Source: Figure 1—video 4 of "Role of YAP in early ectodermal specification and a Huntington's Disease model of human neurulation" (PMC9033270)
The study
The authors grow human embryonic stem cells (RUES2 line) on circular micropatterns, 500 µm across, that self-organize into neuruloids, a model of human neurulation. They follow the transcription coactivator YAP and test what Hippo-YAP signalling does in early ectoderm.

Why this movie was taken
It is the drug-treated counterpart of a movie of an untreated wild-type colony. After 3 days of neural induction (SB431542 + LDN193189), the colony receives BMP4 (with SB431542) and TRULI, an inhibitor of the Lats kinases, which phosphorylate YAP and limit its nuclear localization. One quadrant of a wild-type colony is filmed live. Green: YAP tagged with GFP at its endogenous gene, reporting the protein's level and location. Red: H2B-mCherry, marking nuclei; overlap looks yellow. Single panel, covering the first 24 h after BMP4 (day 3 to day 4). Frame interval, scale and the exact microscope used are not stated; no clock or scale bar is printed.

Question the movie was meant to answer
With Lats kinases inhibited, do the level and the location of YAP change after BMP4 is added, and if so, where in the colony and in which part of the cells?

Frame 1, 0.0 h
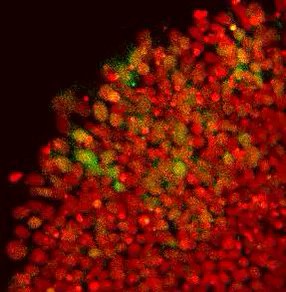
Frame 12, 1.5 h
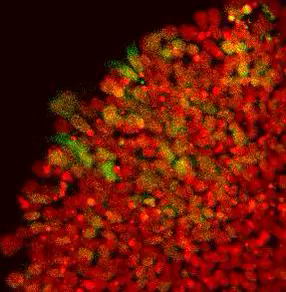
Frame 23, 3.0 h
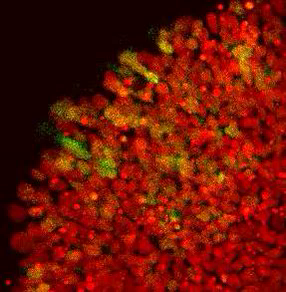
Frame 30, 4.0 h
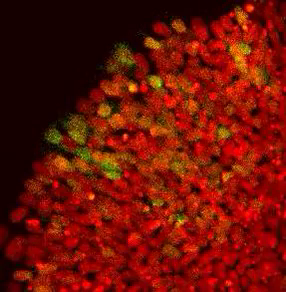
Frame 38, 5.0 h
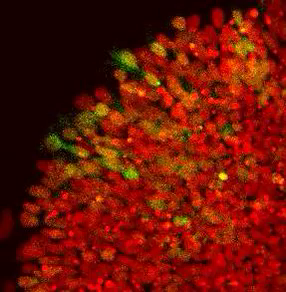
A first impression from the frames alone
With Lats inhibited, YAP level rises but the nuclear share does not. The frames and the notes' measurements show rim YAP rising nearly fourfold. YAP-bearing rim nuclei go from about 2.0 to 1.7 times the brightness of the gaps beside them, so YAP around nuclei rises at least as much as YAP in them. Lats inhibition is expected mainly to favour nuclear entry and stability. Inference: control here may act mostly on YAP amount (synthesis or stability), with import or nuclear retention limited by something other than Lats, such as junctional binding, TEAD abundance or other kinases. The drug may also be only partly active, or overlapping cells may fill the gaps with out-of-focus nuclear YAP.

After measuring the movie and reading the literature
YAP's nuclear contrast falls without the drug too
In the one drug-treated colony YAP brightens about threefold while its nucleus-to-gap contrast falls slightly, but the one untreated colony shows the same fall and a clipped black level could produce it, so the movie does not show that something other than Lats limits YAP in the nucleus.

What cannot be tested comes first: these are compressed 2D movies, one colony per condition, with no raw intensities, pre-drug baseline or drug-only arm. Cause and mechanism are therefore untested.

Neuruloid colonies switch YAP back on at their rim after BMP4. The first reader noted that in the colony also given the Lats inhibitor TRULI, YAP rises but does not become more nuclear, and proposed a limit other than Lats.

The measurement repeats. Over 48 distinct images, green in rim nuclei rises about threefold and in the gaps nearly fourfold; their ratio holds at 1.93 until about 15 h, then drops to 1.65. Red contrast and crowding do not explain it.

The interpretation does not follow. The 1 untreated colony falls too, 1.87 to 1.47; the 1 Huntington's colony is unclear, 1.44 to 1.33 with a peak of 1.63 between. The ratio also hangs on a clipped black level: 25% of early gap pixels are zero against 8% late. A pedestal of 20 removes the fall and one of 10 leaves part of it; dimming late images with a black level of 10 recreates the early value, while dimming with none does not. The pedestal is assumed, so clipping is sufficient, not proven. No pedestal tried makes the ratio rise. Nor is frame 1 surely drug-free: in plain stem cells TRULI shifts the ratio within an hour.

Does the drug act here? The treated ratio is higher than the untreated in 5 of 5 time blocks and 7 of 9 sampled images, but display differs. Evidence against reading much into it: at the free edge treated cells look less nuclear than untreated ones early (outside/inside 0.23 vs 0.14) and more nuclear only late (0.19 vs 0.30), and the Huntington's colony, called more nuclear in the paper, has the lowest ratio in 5 of 5 blocks. This measure does not rank movies reliably.

Also against a pure display account, the late ratio is lower within matched brightness bins. A modest real growth of the cytoplasmic pool, drug or not, stays possible.

The paper reports that total YAP recovers by day 4 in both arms, that the edge rise depends on BMP4, and that TRULI lowers phospho-YAP and raises edge nuclear signal. I found no nuclear/cytoplasmic time course for neuruloids. The nearest outside paper warns that cytoplasmic YAP cannot be reliably estimated in very dense stem cells, the difficulty met here. I score this low.

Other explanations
1. Real modest growth of cytoplasmic relative to nuclear YAP as YAP rises, drug or not. For: lower late ratio in matched brightness bins (bin 150-220: 2.24 to 1.70), residual fall at pedestal 10. Against: haze or clipping can do the same; treated free-edge cells show no rise (0.23 to 0.19). About 35% as a contributor, not exclusive.
2. Lats-independent limit on nuclear YAP under TRULI (first reader). For: the ratio does not rise under any pedestal tried. Against: 1 of 1 untreated colonies falls too; frame 1 may not be drug-free, since 1 h of TRULI already shifts N/C in plain hESC. Not excluded, about 10%.
3. Partial drug action. For: TRULI cut pYAP/tYAP by only 30% in retinal organoids. Against: D4 p/tYAP 0.53 with TRULI vs 0.96 WT. Drug action in this colony is untested. About 10%.
4. Out-of-focus nuclear YAP filling gaps. For: crowded rim; projection status of these movies not stated. Against: H2B gap contrast is constant. Cannot be separated in 2D; a possible contributor.
5. Spill from in-focus nuclei alone. Rejected: a nuclear-only model gives about 5 or more.

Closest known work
Nearest: PMC9033270 (source, opened): same YAP rise in both arms and lower pYAP with TRULI; claims more nuclear YAP at edges. Left as new: only a 2D nucleus/gap time course from single colonies, which is display-sensitive.
PMC7486942 (opened, passages): endogenous YAP-eGFP in MCF10A and H1 hESC; higher density lowers N/C in hESC; states that at very high density in hESC 'it is not feasible to reliably estimate cytoplasmic intensity', the limit met here. No TRULI or BMP4 in the passages read.
PMC8767199 (opened, passages): mouse YAP-emiRFP670 embryos; dominant-negative LATS2 makes YAP nuclear. Mouse, genetic inhibition.
PMC9282237 (opened, passages): improved TRULI derivative; TRULI gives 30% lower pYAP/tYAP in retinal organoids. No live N/C in the passages read.
PMC6251892, PMC9578710 (abstracts only): control of TAZ and YAP shuttling.

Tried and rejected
First segmentation failed (unbounded dilation emptied the gap mask), fixed before a check. Band depth and YAP-positive cutoffs do not change the direction in main or WT; in HD the brightest 20% of outermost cells show no fall (1.64 to 1.64). Crowding: rim nuclear area fraction 0.55 to 0.54. Nuclear-only YAP with blur and chroma subsampling cannot give about 1.7. Saturation at most 0.16% of green pixels. TRULI detail movie is not independent: mirrored, its first images match main near frame 75 and its last frame 179, so its legend's 18-24 h looks wrong (about 10-24 h). My earlier statement that treated free-edge cells show the drug is working is withdrawn: early values run the other way. Searches for Lats inhibition changing YAP amount but not place, and TRULI in stem-cell models, found no closer case.

